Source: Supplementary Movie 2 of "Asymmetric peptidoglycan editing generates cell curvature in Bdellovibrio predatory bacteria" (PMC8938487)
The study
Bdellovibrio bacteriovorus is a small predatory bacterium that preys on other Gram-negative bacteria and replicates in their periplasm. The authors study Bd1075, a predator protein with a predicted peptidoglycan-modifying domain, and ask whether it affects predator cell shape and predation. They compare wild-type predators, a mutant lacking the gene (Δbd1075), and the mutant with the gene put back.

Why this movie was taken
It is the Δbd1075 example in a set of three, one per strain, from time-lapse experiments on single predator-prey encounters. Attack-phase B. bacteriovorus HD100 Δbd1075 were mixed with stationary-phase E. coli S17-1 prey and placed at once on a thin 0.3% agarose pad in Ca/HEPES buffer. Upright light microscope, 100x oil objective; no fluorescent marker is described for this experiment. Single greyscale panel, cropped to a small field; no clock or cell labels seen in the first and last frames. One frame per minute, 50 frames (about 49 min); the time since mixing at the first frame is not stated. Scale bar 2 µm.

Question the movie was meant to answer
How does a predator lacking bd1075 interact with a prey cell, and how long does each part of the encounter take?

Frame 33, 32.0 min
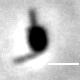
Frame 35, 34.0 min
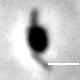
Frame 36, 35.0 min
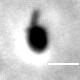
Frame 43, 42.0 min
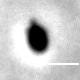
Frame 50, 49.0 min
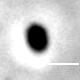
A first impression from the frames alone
Entry has two speeds: the front half goes in quickly, the rear half slowly. Seen: about 1.0 µm projects at 38 min, 0.75 at 39, 0.5 at 40 and just under 0.4 at 42; a small nub remains at 44 and nothing measurable at 45-46 min. That is about 0.2 µm/min for the first half and far slower afterwards. A single pulling process against constant resistance would not predict such a break. Inference: the trailing half meets more drag from a tight port, limited room in the periplasm, prey turgor, or poor fit of a straight mutant cell in an ovoid prey. The predator may also need prey wall to be remodelled ahead of its tip before the rear can follow. Because this strain lacks a cell-shape gene, a slowdown confined to the second half would be an informative phenotype: the port would be normal and the accommodation impaired.

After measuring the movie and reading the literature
Mutant predator's entry slows before it finishes
In the one recorded mutant attack, the Bdellovibrio cell slid more than half of its exposed body into its prey in about two minutes and needed about five more for the rest, but one wild-type attack may have slowed in proportion too, so the slowing cannot be put down to the mutation.

The tests needed to blame the mutation cannot be run: there is one entry per strain, at one-minute steps, with no label for wall or port. One available test also came out against it. The single wild-type entry appears to slow in similar proportion.

What is seen is solid for one cell. Bdellovibrio enters prey through a narrow hole. In this Δbd1075 entry the exposed rod, about 0.8 µm after baseline subtraction, shortened to 0.34 µm between 38 and 40 min (about 0.23 µm/min), then by about 0.07 µm/min until 45 min. Noise was 0.03 µm, and the shape survives changes of threshold and reference point. Density outside the prey fell with length and focus was steady, so tilt is unlikely. Constant speed fails, but smooth slowing fits within noise. "Slows" is shown; "two speeds" is not. The last quarter micrometre is near the resolution limit.

Splitting entry at half length, the mutant took 1.3-1.7 then 3.2-3.5 min; the complemented cell 1.3-1.6 then 0.9-1.6; the wild type 0.6-0.8 then 1.1-1.4, its front half poorly timed because a passing cell intervenes. Against the complemented cell the mutant's delay is all in the rear half. Against the wild type it is in both. These two comparisons disagree.

Prey also differed. The mutant's prey was larger, still oval (aspect ratio about 1.46, against 1.02 and 1.14) and entered at its pole, not its side. The pole was drawn into a cone as the rear went in. Predators lacking two wall-softening enzymes take 7.4 instead of 4.4 min to enter E. coli, so an under-softened prey wall is my leading, untested explanation. Lack of length inside is unlikely, since slowing began about halfway into the longest prey. The final nub may be tented envelope or a sealing bubble, a structure reported from tomography. The first reader's "normal port, impaired accommodation" cannot be decided.

The paper plots total entry time only (Fig. 2 and Supplementary Figs. 8-10). Supplementary Fig. 11 prints these stills, labelled 7 min, above the mutant median of 6. I found no length-time trace of entry in the open literature searched. What is new is therefore small: three single traces.

The authors scored 90 entries per strain. Measuring exposed length in those films, with prey roundness and entry site as covariates, would settle where the mutant's extra two minutes fall.

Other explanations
1. Ordinary end-slowing of any entry, seen for longer here because this entry was slow overall, about 25%. For: wild-type ratio 1.5-2.0 overlaps the mutant's 1.9-2.7, and both halves are 2-3 times longer in the mutant than in the wild type. Against: the complemented entry shows no slowing (0.7-1.0).
2. Accommodation defect of the straight rod (first reader's idea), about 15%. For: total entry is slowed in the mutant, 90 cells per strain, and complementation restores it; against the complemented cell only the rear half is longer. Against: the wild-type comparison does not show a rear-only delay; strain is confounded with prey shape and entry site; slowing began about halfway into the longest prey (1.7 µm), so lack of length is a poor fit.
3. The last 0.2 µm is a sealing bubble or tented envelope over a predator already inside, about 20% for the final 2-3 min, compatible with the others. For: cone shape; a bubble at the sealed pore is reported. Against: the tail starts at about 0.3 µm, with a rod plain at 40 min.
4. Tilt out of plane, about 5%.
5. Blur or thresholding, about 5%: the same measurement gives no tail in the complemented movie.
6. Uneven frame timing, about 5%: Supplementary Fig. 11 labels 1-min steps, with no independent clock.

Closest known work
Nearest: PMC8938487 (opened), same movie and slower total entry without bd1075; what is left as new is only the length-time trace of single entries.
PMC3276566 (opened): entry slowed by loss of two prey-wall endopeptidases (7.44 against 4.44 min), rounding normally finishes with entry; differs in gene, and no length-time trace in the passages read.
PMC10482364 (opened, review): narrow entry pore, reinforcing collar, bubble at sealed pore, source of entry force unknown; no kinetics.
PMC10225642 and PMC11003981 (opened): entry structures, squeezing, junction adhesin; no speed profile in passages read.
PMC10127604, PMC6985089: listed, not opened. Searches: checks.

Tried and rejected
Tilt and focus loss. Threshold dependence (same shape throughout). Blur-made tail (absent in complemented movie). One constant speed (rms 0.059 µm against noise 0.032). A proven sharp break: too strong. My own earlier statement that neither other movie slows: withdrawn for the wild type after a check. Wild-type curve fits do not separate models; frames at 21, 25 and 28 min are contaminated by passing cells. Fixed grey levels 170/190 failed in the wild-type movie and 190 in the complemented one. At relative threshold 0.6 the complemented plateau is noisy (SD 0.086).
Tests that the causal claim needs and that cannot be run here: more entries per strain, prey-shape-matched entries, finer time steps, labelled predator and periplasm.

